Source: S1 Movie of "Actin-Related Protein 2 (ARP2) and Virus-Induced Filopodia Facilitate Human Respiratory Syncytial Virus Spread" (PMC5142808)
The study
The authors infect human lung epithelial A549 cells with respiratory syncytial virus (RSV) and use siRNA knockdown to test whether the actin-related protein ARP2, part of the ARP2/3 actin-nucleating complex, has a role in infection.

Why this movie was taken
It is the control-siRNA condition, to be compared with a matching movie of ARP2-knockdown cells. A549 cells were transfected with a negative control siRNA (siControl), and 48 h later infected with RSV-GFP at a low dose (MOI 0.1). The virus carries an added GFP gene, so green reports viral gene expression in infected cells; uninfected cells carry no label, and there is no actin or nuclear marker. Single panel, live confocal imaging (63x objective), one image about every 6 min, from 24 to 48 h post-infection. The printed clock (h:min:s) starts at 0 and reads 21:51:00 in the last usable frame. Scale bar 20 µm.

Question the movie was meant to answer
How do RSV-infected control cells look and behave over this period, and does GFP signal in the field change over time?

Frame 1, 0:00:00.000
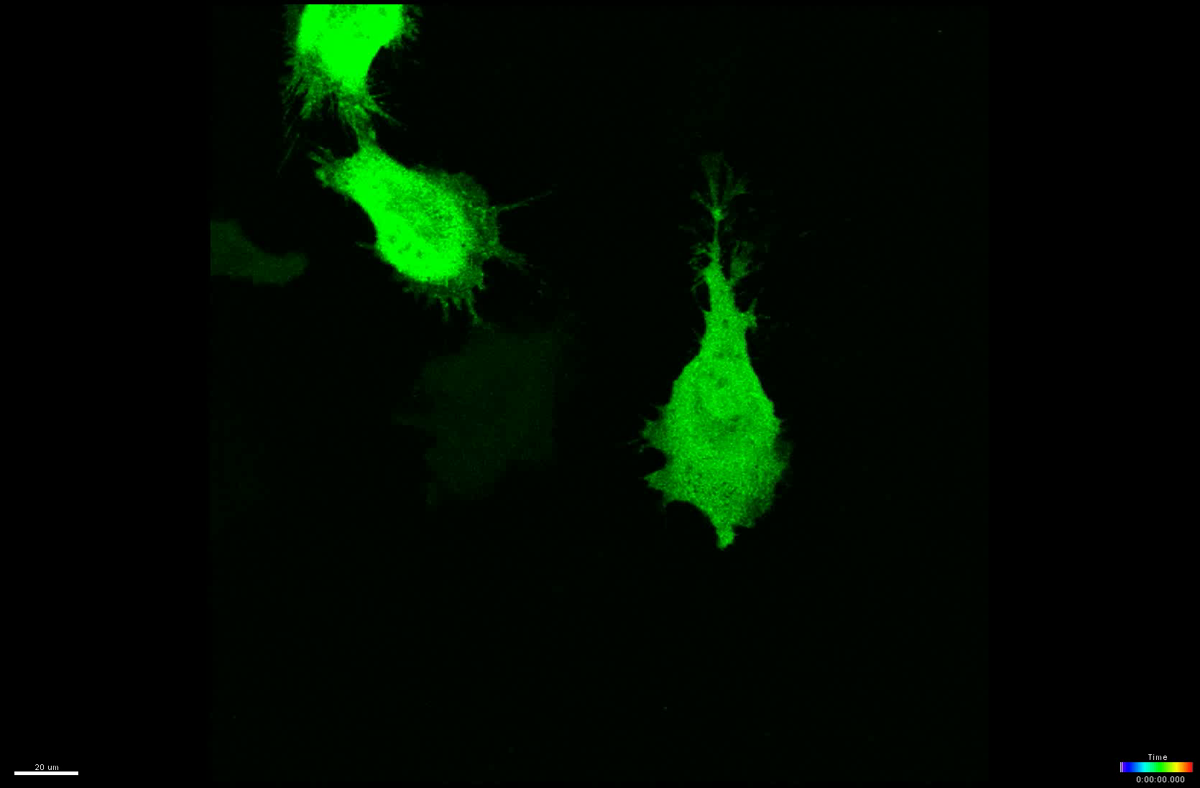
RSV is a negative-strand RNA virus whose polymerase transcribes its genes in the cytoplasm of the A549 cell. The added GFP is made alongside the viral proteins, so its level reports viral gene expression but does not mark virions. From other work, RSV assembles at the plasma membrane, often as filaments, and spreads both as released virus and between touching cells. ARP2/3 nucleates branched actin, which drives lamellipodia and can feed filopodia. This control retains ARP2, and so sets the baseline for protrusion, motility and spread.

At 24 h post-infection the cells are at very different stages. Three express GFP strongly, while a broad, flat cell below the upper pair and another at the field's edge are dim, and a third, just beyond the lone cell's process, is barely above background. The dim cells were probably infected later or express viral genes weakly. Uninfected neighbours probably occupy some of the dark space, unseen.

The bright cells are well spread and rich in protrusions: the upper pair bristle with fine, filopodia-like spikes and nearly touch through them, and the lone cell carries a long, branched process tens of micrometres from its body. Cytosolic GFP fills these processes, so their shape suggests active actin, though a retracting tail or retraction fibres could look similar. A single frame cannot show which are growing.

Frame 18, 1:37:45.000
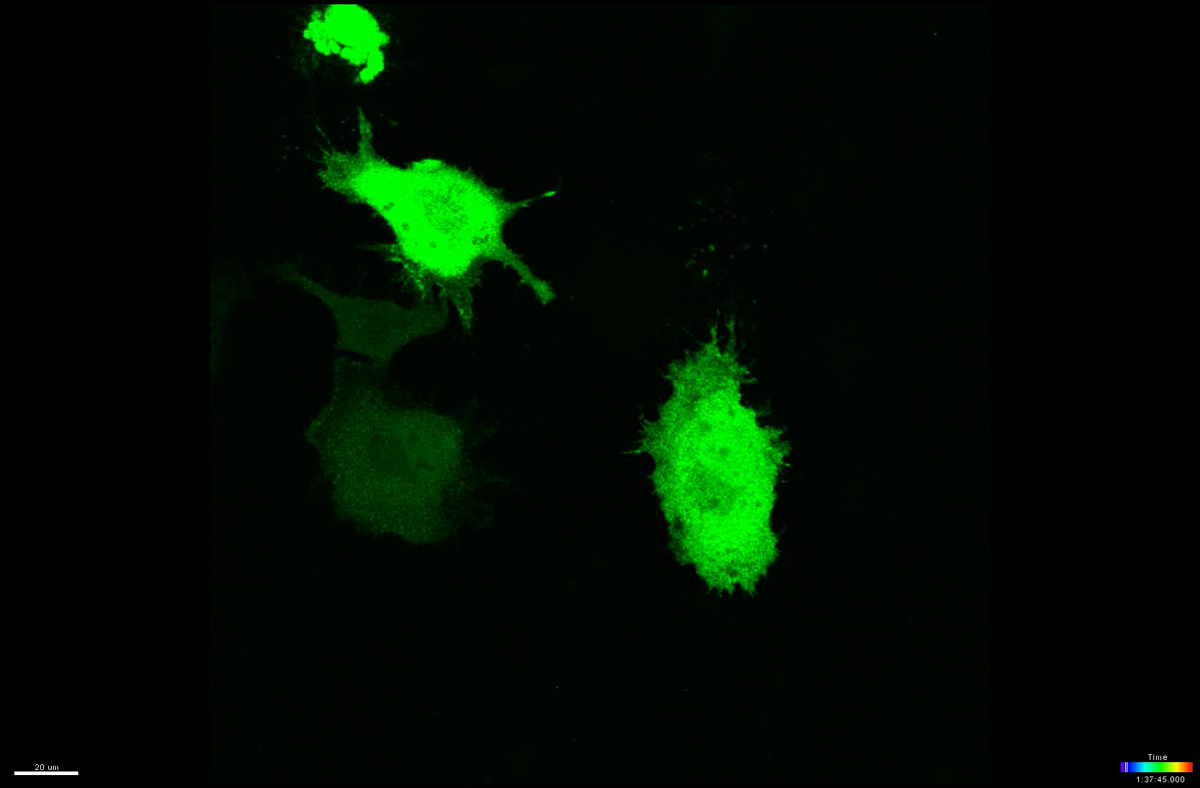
The infected cells are moving, and one is probably dying. The lone bright cell's long process is a trailing tail: it thinned and pulled in over the first hour while the opposite end broadened and advanced. It left GFP-containing specks on the old track, probably torn-off tail and retraction-fibre fragments; GFP alone cannot identify them as virus.

The topmost cell stayed spread and tethered to its neighbour by thin strands until 1:26, then within six minutes collapsed into a compact, blebbing mass. Such speed suggests actomyosin contraction during apoptosis, though there is no death marker to confirm it.

The dim flat cell crawled away from the lone cell and brightened modestly, consistent with accumulating viral gene expression. The other dim cell, entering from the edge, elongated and now lies between it and the surviving bright cell, apparently touching the flat cell. Contact here does not show transmission, since both dim cells already expressed GFP. The faintest cell, beyond the old tail, has almost crawled out of view.

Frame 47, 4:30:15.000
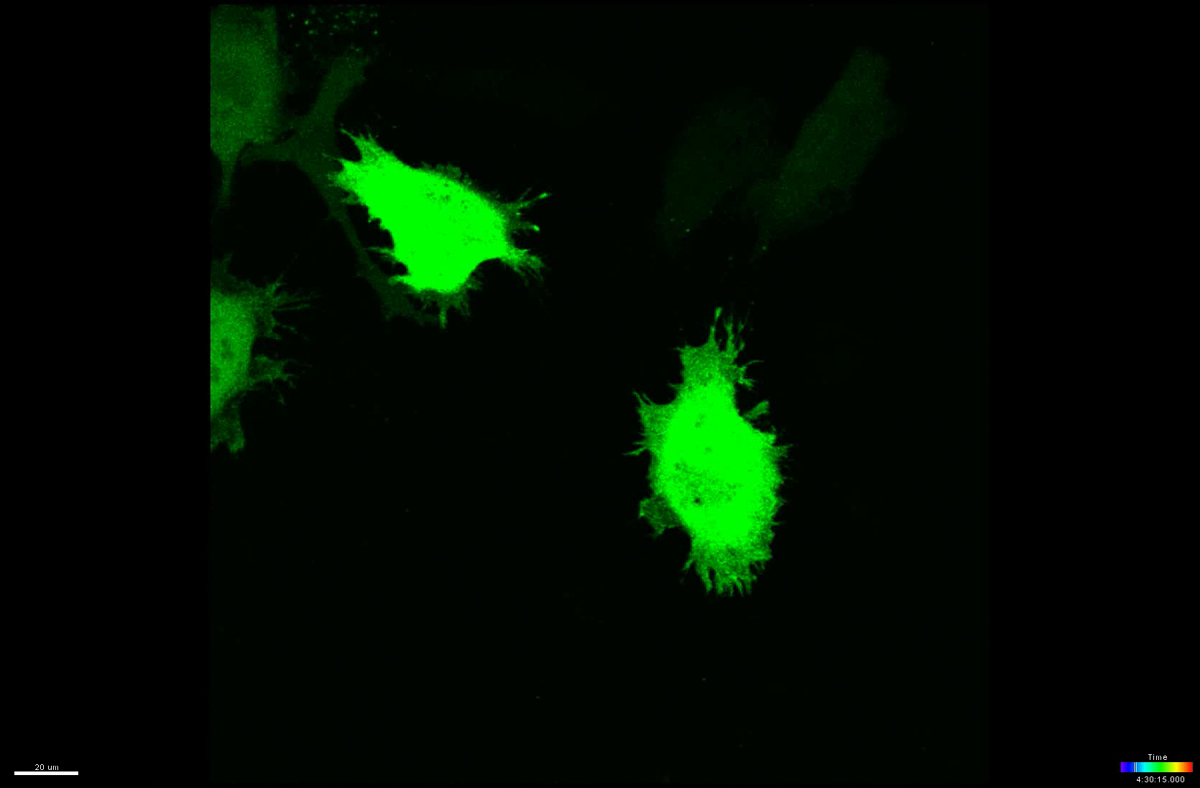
Viral gene expression is rising, and two more infected cells have become detectable near the lone cell's old track. One, barely above background beside the upper bright cell since about 1:10, crawled some 50 µm to its present place; the other appeared in place from about 2:10, and its GFP rose about fivefold between 2:35 and 4:30. Because RSV-driven GFP typically takes many hours to become detectable, both were most likely infected before the movie began, rather than by the specks the lone cell left. The lone cell also brightened while still spread, and over a third of its area now saturates.

The flat cell brightened further as it crawled out of view, its trailing edge drawn into spikes. Its dim partner stretched thin along the surviving bright cell and now reaches another GFP-positive cell that entered from the side. The lone cell has stopped advancing; its spiky margins remodel at both ends without net travel.

The blebbed cell sent lobes and spikes over its old footprint, then faded in place: its GFP halved between 3:38 and 3:44 without a change of shape, and only specks remained by 3:50. This favours apoptosis ending in membrane failure over recovery and migration.

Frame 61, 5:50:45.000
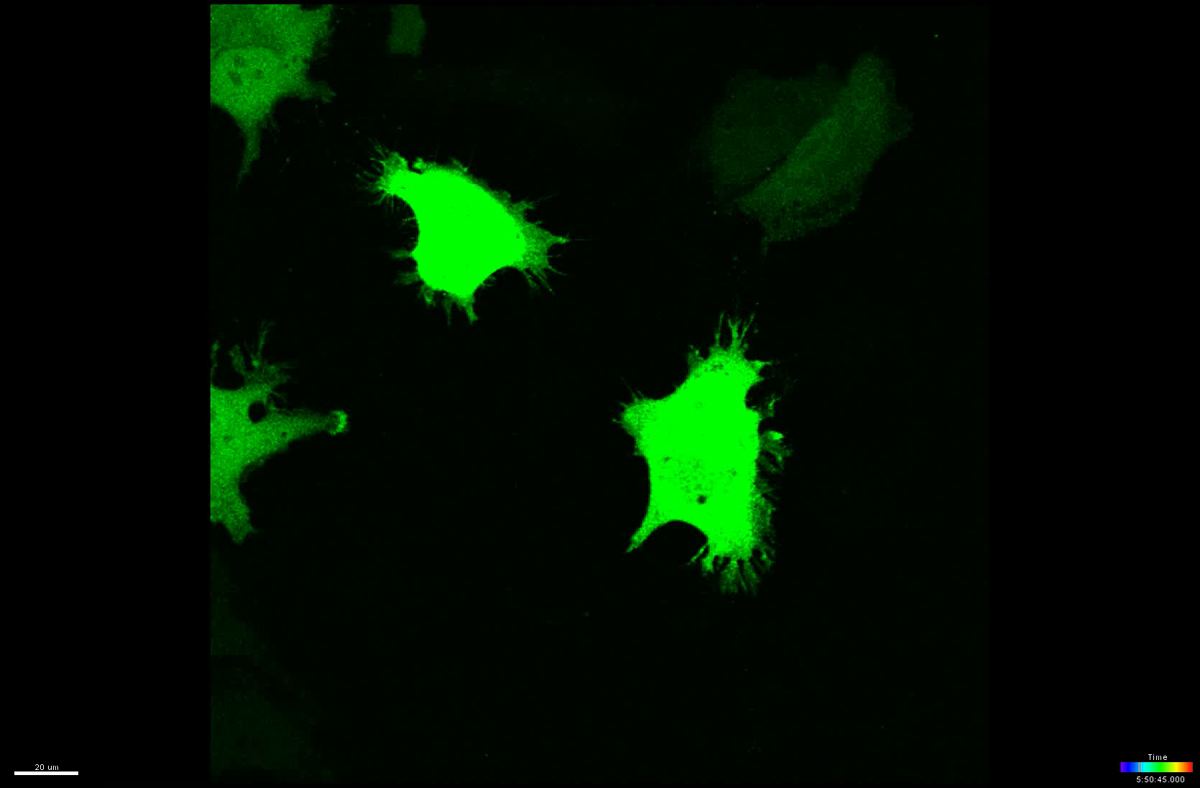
The infected cells still remodel their shape and contacts quickly while viral gene expression climbs. The dim partner let go of the surviving bright cell: its long tail withdrew, leaving one thin strand at the bright cell's tip that was gone by about 5:22, as its body pulled out of the field. Tail detachment is normally driven by myosin contraction and loss of adhesions, so these contacts may last only hours or less.

The spiky cell at the edge, probably the flat cell returning, pushed out a broad process roughly 20 µm in half an hour. Its GFP-rich, blunt tip is probably a thicker ruffling front, the kind of edge ARP2/3 builds elsewhere. The gap behind it could be a vacuole or substrate enclosed by merging lobes.

The two late-emerging cells brightened and spread against each other. A third, long and faint, has emerged in place above the surviving bright cell since about 4:15, its GFP more than doubling by 5:45. Another faint cell appeared below the flat cell, either newly expressing or crawling in. Both brightest cells only reshaped their margins; saturation spread to about half the lone cell's area, so its true rise is underestimated.

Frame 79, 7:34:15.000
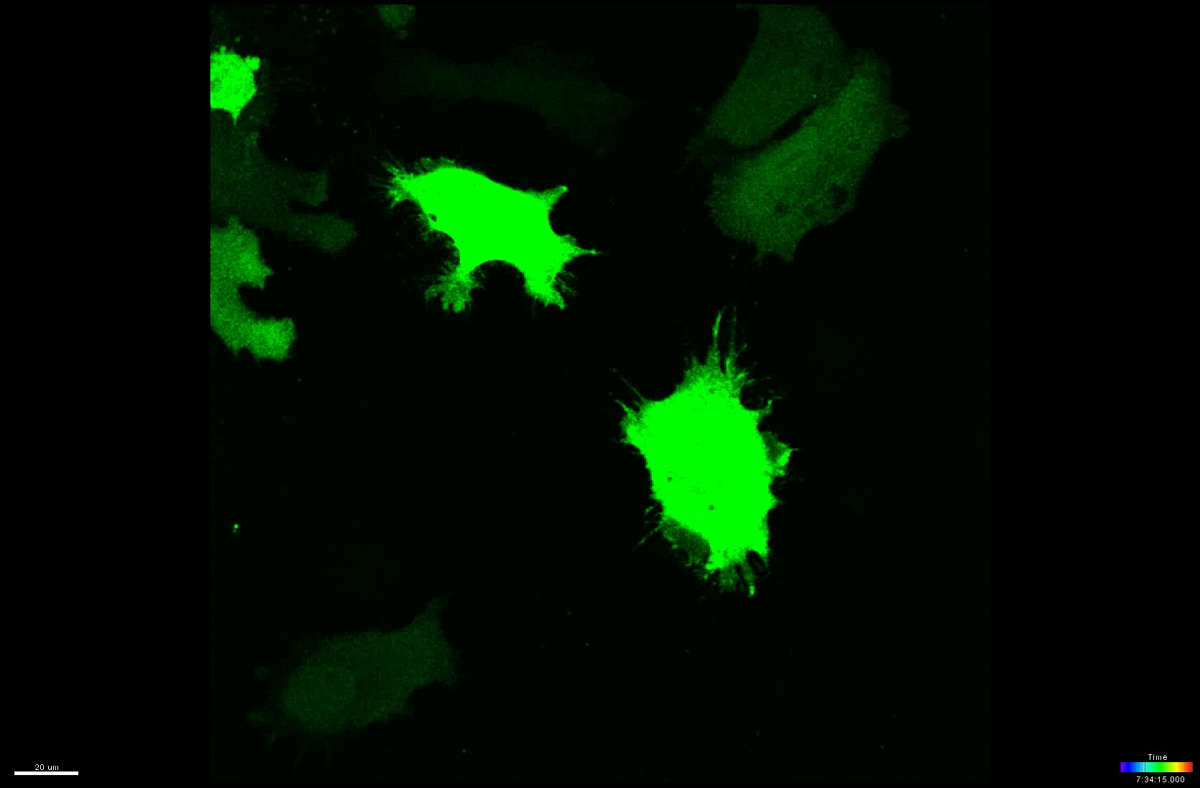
Infected cells on this side of the field are crawling and changing adhesion, while viral GFP keeps rising in the weaker expressers. The faint cell below settles my earlier question: it crawled in, travelling tens of micrometres in this interval. The spiky edge cell pulled its broad process back and was almost out of view by about 7:00, so that front was short-lived. A lobed cell then entered above its old position, perhaps the same cell, alongside a dimmer newcomer.

The cell that had entered near the upper edge is the second to contract abruptly. It was still spread at 7:11, lost its whole margin by 7:17, shrank further and had sprouted small blebs by 7:34. Early apoptosis fits the first cell's course, although rounding for division is not yet excluded; its thickening concentrates GFP in the optical section, so the brightening need not mean new expression.

The two late-emerging cells brightened while a gap opened between them, and the long, faint cell nearby has become clearer in place. Both brightest cells kept extending and retracting lobes and spikes with little net travel, so strong viral expression has not stopped protrusion.

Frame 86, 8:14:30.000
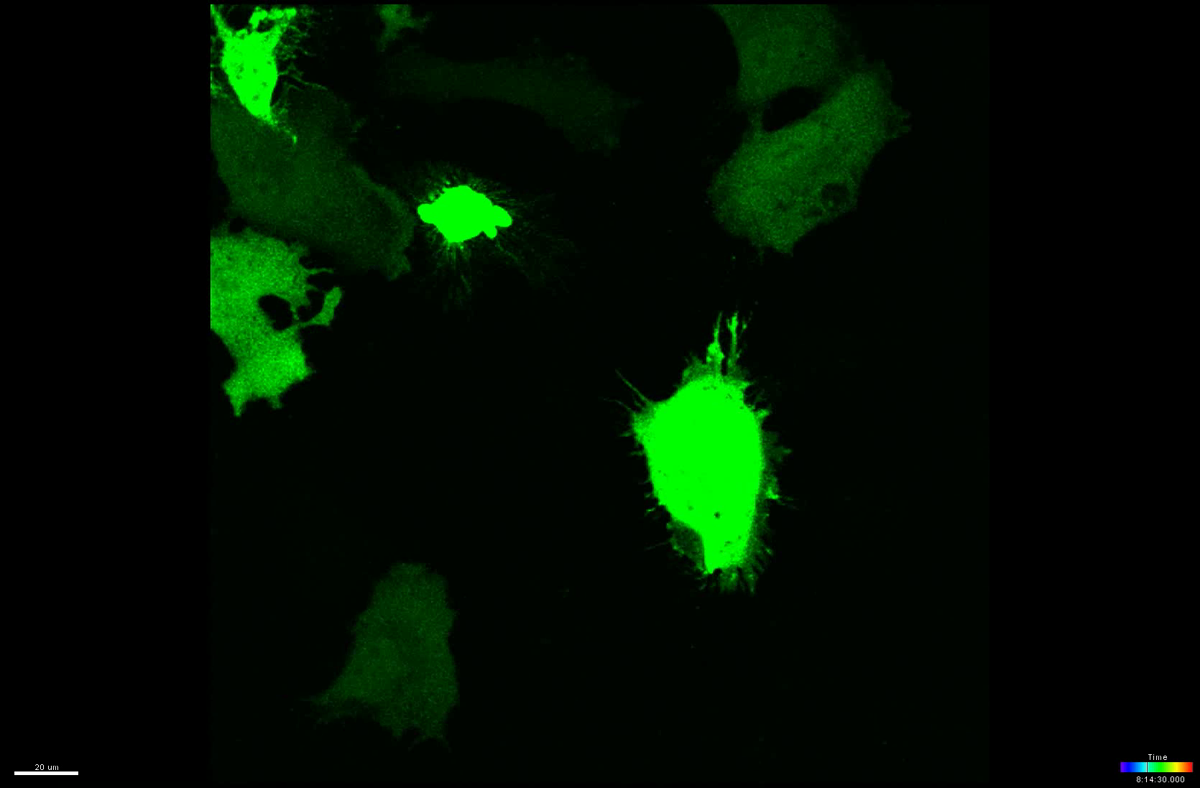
The upper of the two brightest infected cells has abruptly lost its adhesion-supported shape. It narrowed slightly, then between about 8:09 and 8:14 its spread body collapsed into a compact, blebbed mass, leaving a halo of retraction fibres still anchored to its old footprint. Such speed suggests actomyosin contraction overpowering adhesions. Early apoptosis is plausible, given two earlier collapses, but mitotic rounding remains possible.

A dim neighbour had spread a broad, thin lamella up to this cell beforehand; its edge now borders the collapsed body, though nothing shows that contact triggered the collapse. The lobed cell spread too, its lobes joining around dark gaps, which supports my earlier idea of enclosed substrate over a vacuole.

The contracted cell near the upper edge sent out beaded, branching processes from about 7:40 around a core that stays compact. The first collapsed cell passed through a similar branched form before it faded, and no daughter is visible, so this cell is probably disassembling rather than respreading. The two late-emerging cells have re-formed contact across their gap.

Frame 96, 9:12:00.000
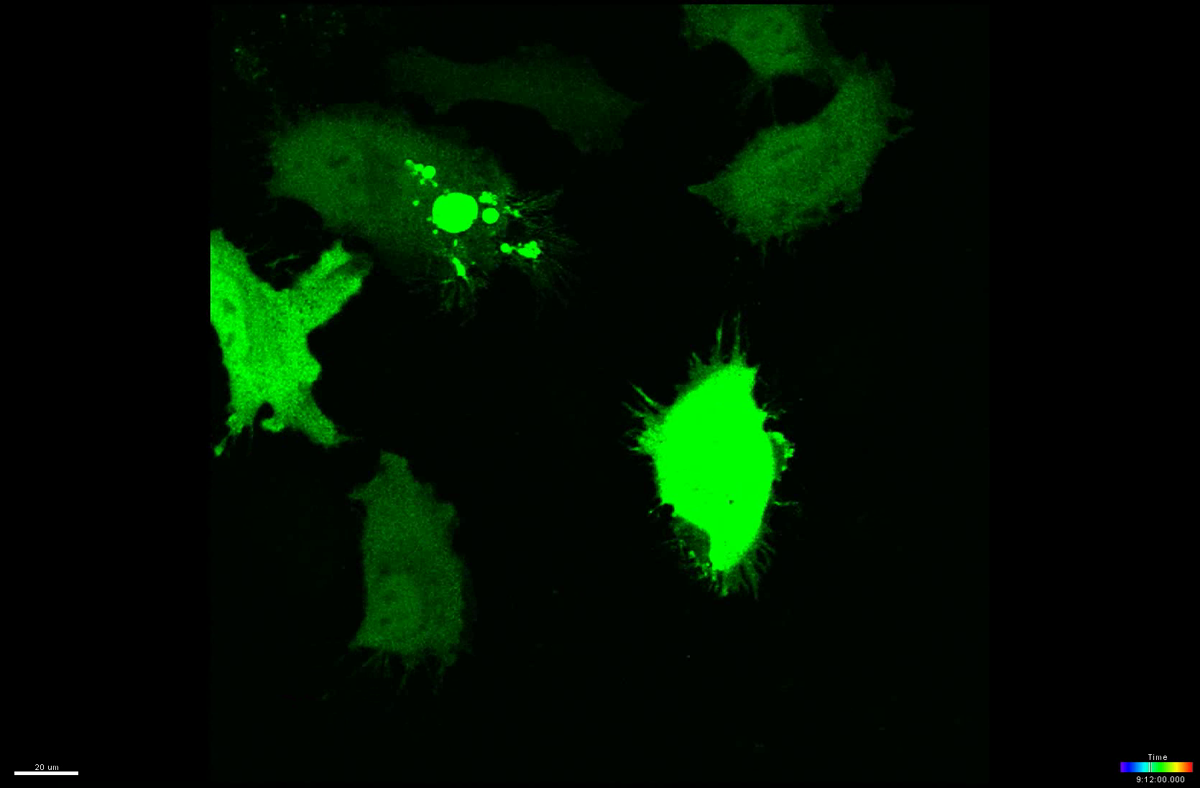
The collapsed infected cell is dismantling itself, making apoptosis much more likely than the mitotic rounding I kept open. Its blebs multiplied and stretched outward by about 8:30, then many separated into rounded bodies by 8:43-8:55 as the core became spherical. Contractile blebbing followed by fragmentation is typical of apoptotic disassembly; the pieces stay GFP-filled, so their membranes probably remain sealed, though no death marker confirms this.

The dim neighbour crawled across the site, its lamella now overlapping the remains. It may be sliding under them or beginning to engulf them, but overlap alone shows neither uptake nor viral transfer.

The branched cell near the upper edge died. Between 8:43 and 8:49 its branches broke into beads and its core lost about a third of its GFP while keeping its outline, and by 8:55 only specks were left. Fading in place favours membrane failure over crawling away or detachment. The lobed cell withdrew one thin arm and sent a new broad one toward the dim neighbour, while the faint cell below advanced some 30 µm. Survivors therefore remain motile while other infected cells are lost, so total field GFP need not track viral expression per cell.

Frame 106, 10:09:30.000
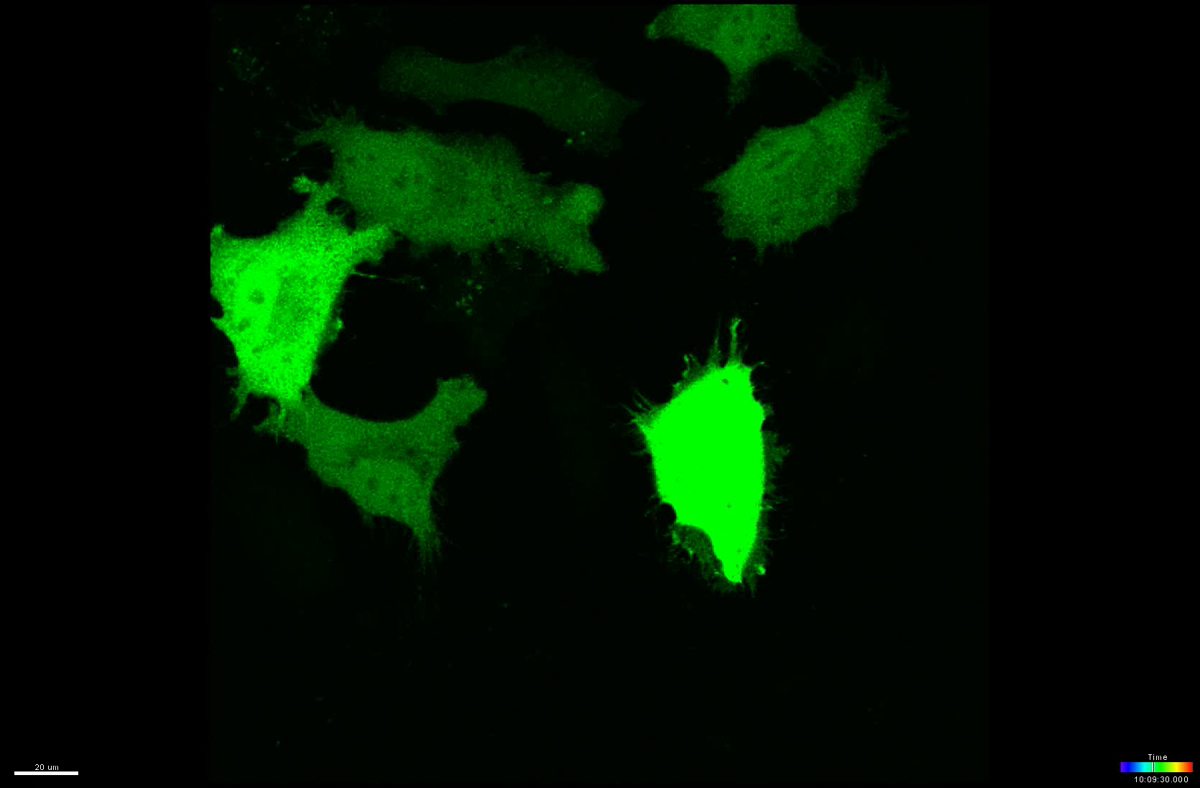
The dying cell's remains have been cleared from the imaged plane. Its spherical core broke into smaller bodies by about 9:40, only strands and beads remained by 9:58, and scattered specks are left now. Further fragmentation and detachment are likely, but leakage of GFP through failing membranes would also erase the signal. The dim neighbour, meanwhile, advanced through the site behind a front that now forks into two blunt lobes. It shows no bright inclusions, which weakens my engulfment idea without excluding it.

The lobed cell moved farther into view and touched the faint cell below by about 9:40, while its upper processes reached the dim neighbour. The faint cell then drew up its rear, flattened and sent a new arm away from the contact, resembling contact-redirected locomotion in other cells. These contacts join already GFP-positive cells, so they cannot demonstrate transmission. The late-emerging pair again separated to thin strands, while the brightest cell only remodelled its spiky margin.

A long, very faint cell beside the brightest cell has become detectable in place since about 9:20, so viral expression is still starting in new cells; when it was infected is unknown.

